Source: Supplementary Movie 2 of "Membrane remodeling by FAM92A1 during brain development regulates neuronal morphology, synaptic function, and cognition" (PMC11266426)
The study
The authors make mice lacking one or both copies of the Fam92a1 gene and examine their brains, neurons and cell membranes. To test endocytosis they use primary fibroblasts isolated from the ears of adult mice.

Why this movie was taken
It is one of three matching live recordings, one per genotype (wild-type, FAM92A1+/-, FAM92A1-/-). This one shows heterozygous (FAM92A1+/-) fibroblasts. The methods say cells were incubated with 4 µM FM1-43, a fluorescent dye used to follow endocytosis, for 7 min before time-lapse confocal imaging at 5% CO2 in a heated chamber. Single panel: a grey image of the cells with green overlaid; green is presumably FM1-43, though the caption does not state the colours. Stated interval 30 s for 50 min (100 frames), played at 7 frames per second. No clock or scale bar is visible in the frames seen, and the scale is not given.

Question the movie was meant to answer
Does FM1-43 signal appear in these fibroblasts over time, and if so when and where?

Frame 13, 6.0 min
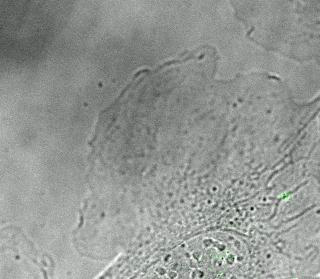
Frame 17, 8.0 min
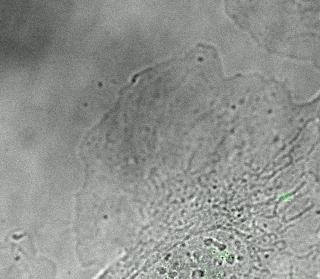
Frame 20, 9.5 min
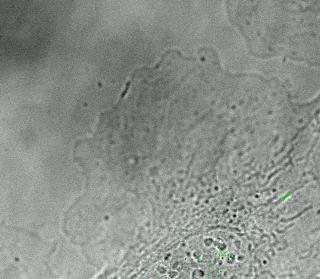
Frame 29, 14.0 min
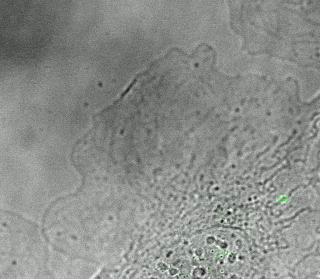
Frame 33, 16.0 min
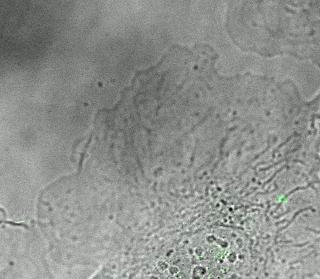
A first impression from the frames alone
A lamellar granule drifts rearward for about 20 min, then stops near the time the crest contacts the neighbour. In the sheets, what appears to be one dark granule starts close behind the crest margin at about 4 min. It moves steadily rearward until about 28 min, by roughly a tenth of the field width judged by eye, then barely moves for the last 20 min. A speck on open substrate stays fixed during the drift, so stage movement is unlikely. The notes do not describe this. From other work, particles coupled to actin move rearward in lamellae and slow when adhesions engage the flow. The stop falls close to first crest contact at about 25 min, so contact may stall local flow; that link is inference from one granule.

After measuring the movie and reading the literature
Cell edge sweeps debris rearward, then it stalls
In one cell, a dark speck lying outside was overrun by the advancing edge, carried rearward for about 25 minutes and then nearly stopped; two other specks stopped at different times, so contact with the neighbouring cell is not a sufficient account and the cause of the stop stays open.

A heterozygous fibroblast spreads its lamella over glass bearing a few loose dark specks. The reported granule is one of them. At first it lies motionless just outside the crest at (203,48); the crest overruns it at about 3 min. It then travels rearward about 36 px, 11% of the field, at 1.46 px/min, and at 28.5 min (27-30) nearly stops, creeping at 0.18 px/min. It is found in every frame from 9 to 100 while a speck on bare glass stays still. The observation is right, for one granule in one cell.

The inferred link to the neighbour is not supported. The margins first touch at about 21-25 min by eye. The granule's fastest two minutes, 2.5 px/min, come after that. Of three granules that travelled and then rested, only this one stopped soon after touch. E, nearer the neighbour, stopped at about 21 min (19-22.5), before or at touch; B stopped at 39.5 min (38-41) under a free margin. D, close beside the contact, went on moving rearward from 32 to 49 min, though slowing.

My own alternative, a stop at a set depth behind the margin, also failed when measured. The granule was already 34-37 px deep while moving at 1.0-1.8 px/min, and stopped at 35 px; E and D moved at about 1 px/min or more at 40-44 px; a third speck rests at 15-18 px. Why this granule halted so sharply is therefore open: adhesions, a local slow zone, uptake into the cell, or contact along its path alone. There is no actin or adhesion marker to decide.

What stands is that all three specks reached by the margin were displaced rearward, two far and one by 4-5 px; for the second, the link across a ruffle is ambiguous in two frames. This is known behaviour: beads at a fibroblast's edge ride actin rearward (PMC5299216), at speeds here within those reported for lamellae (PMC2535565). Slowing of flow behind a cell-cell contact is published in fly hemocytes (PMC4398973).

Separately, Fig. 7i arrows this very granule; its heterozygous row is frames 4-19. The text reads it as FM1-43 uptake delayed to 180 s. That panel falls just after the crest passes the speck, and the public movie shows no green at it. The lamella's green is flat at 2-3, so thresholding or compression could hide faint dye: this is a question for the raw data, not a disproof. The population measurements in Fig. 7g,h and k are separate.

Verdict: real, ordinary transport of debris; the contact explanation is unsupported and the stop unexplained.

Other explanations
1. Contact stalls local flow (about 12% as main cause of A's stop). For: A, 1 of 3 granules, stops sharply 4-8 min after first touch (about 21-25 min, by eye), and depth does not explain that stop. Against: A's fastest bin, 26-28 min, follows touch; E, nearer the neighbour, stops before or at first touch; B stops at 39.5 min under a free margin; D, about 15-25 px from the contact, still moves rearward (205,64)->(204,77) over 32-49 min, more slowly late (1.15 to 0.54 px/min). No repeat event to test it. 
2. Slow inner zone at fixed depth (about 20% as sole cause). For: C, 38-50 px deep, is nearly still, and B slows gradually 1.55->0.09 px/min while depth rises unevenly from 16 to about 55 px. Against: A, D, E and the third speck as above. 
3. Uptake into the cell or change of carrier (about 15%): cannot be separated in single-plane bright field. 
4. Stage drift or focus: <2%. 
5. Identity swap: <3% for A; about 10% for speck2-to-B.

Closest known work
Nearest: PMC5299216 (opened): beads bound at the lamellipodium edge of Swiss 3T3 fibroblasts ride rearward at actin's speed; it also states that flow slows in the lamellum. Same: a surface object carried back from a fibroblast's edge. Differs: coated beads placed by optical trap, about 47 nm/s; here chance debris at roughly 0.3 µm/min. 
PMC2535565 (opened): fast lamellipodial flow (0.5-7 µm/min) and slow lamellar flow (0.05-2.5), the boundary set by focal adhesions. Our speeds fit the slow range, but a halt at fixed depth was not confirmed here. 
PMC4398973 (opened): in colliding Drosophila hemocytes flow falls in a corridor behind a new cell-cell adhesion; this is the first reader's idea, already in print. 
PMC3791455 (not opened; abstract): macrophages lift substrate-bound bacteria with a lamellipodium. 
Left as new: only the instance, natural debris in one FAM92A1+/- fibroblast, and that the paper's uptake example is this speck.

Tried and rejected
The depth rule (stop at 35-60 px behind the margin), held in my first draft from kymographs by eye, is withdrawn after measuring it. That margin lies a few px outside the true edge, includes a glass speck before contact, and merges the two cells' gap from about frame 37, so E's later depths (70-80 px) and depths near the contact are not usable. Automatic linking of all puncta (411 tracks) was too dense near the nucleus for a flow map. C has no meaningful break (19-46 min). E's break is approximate: it speeds to 1.2 px/min at 12-18 min, then stops. Contact time is by eye. Frame differences show no repeated or spliced frames.

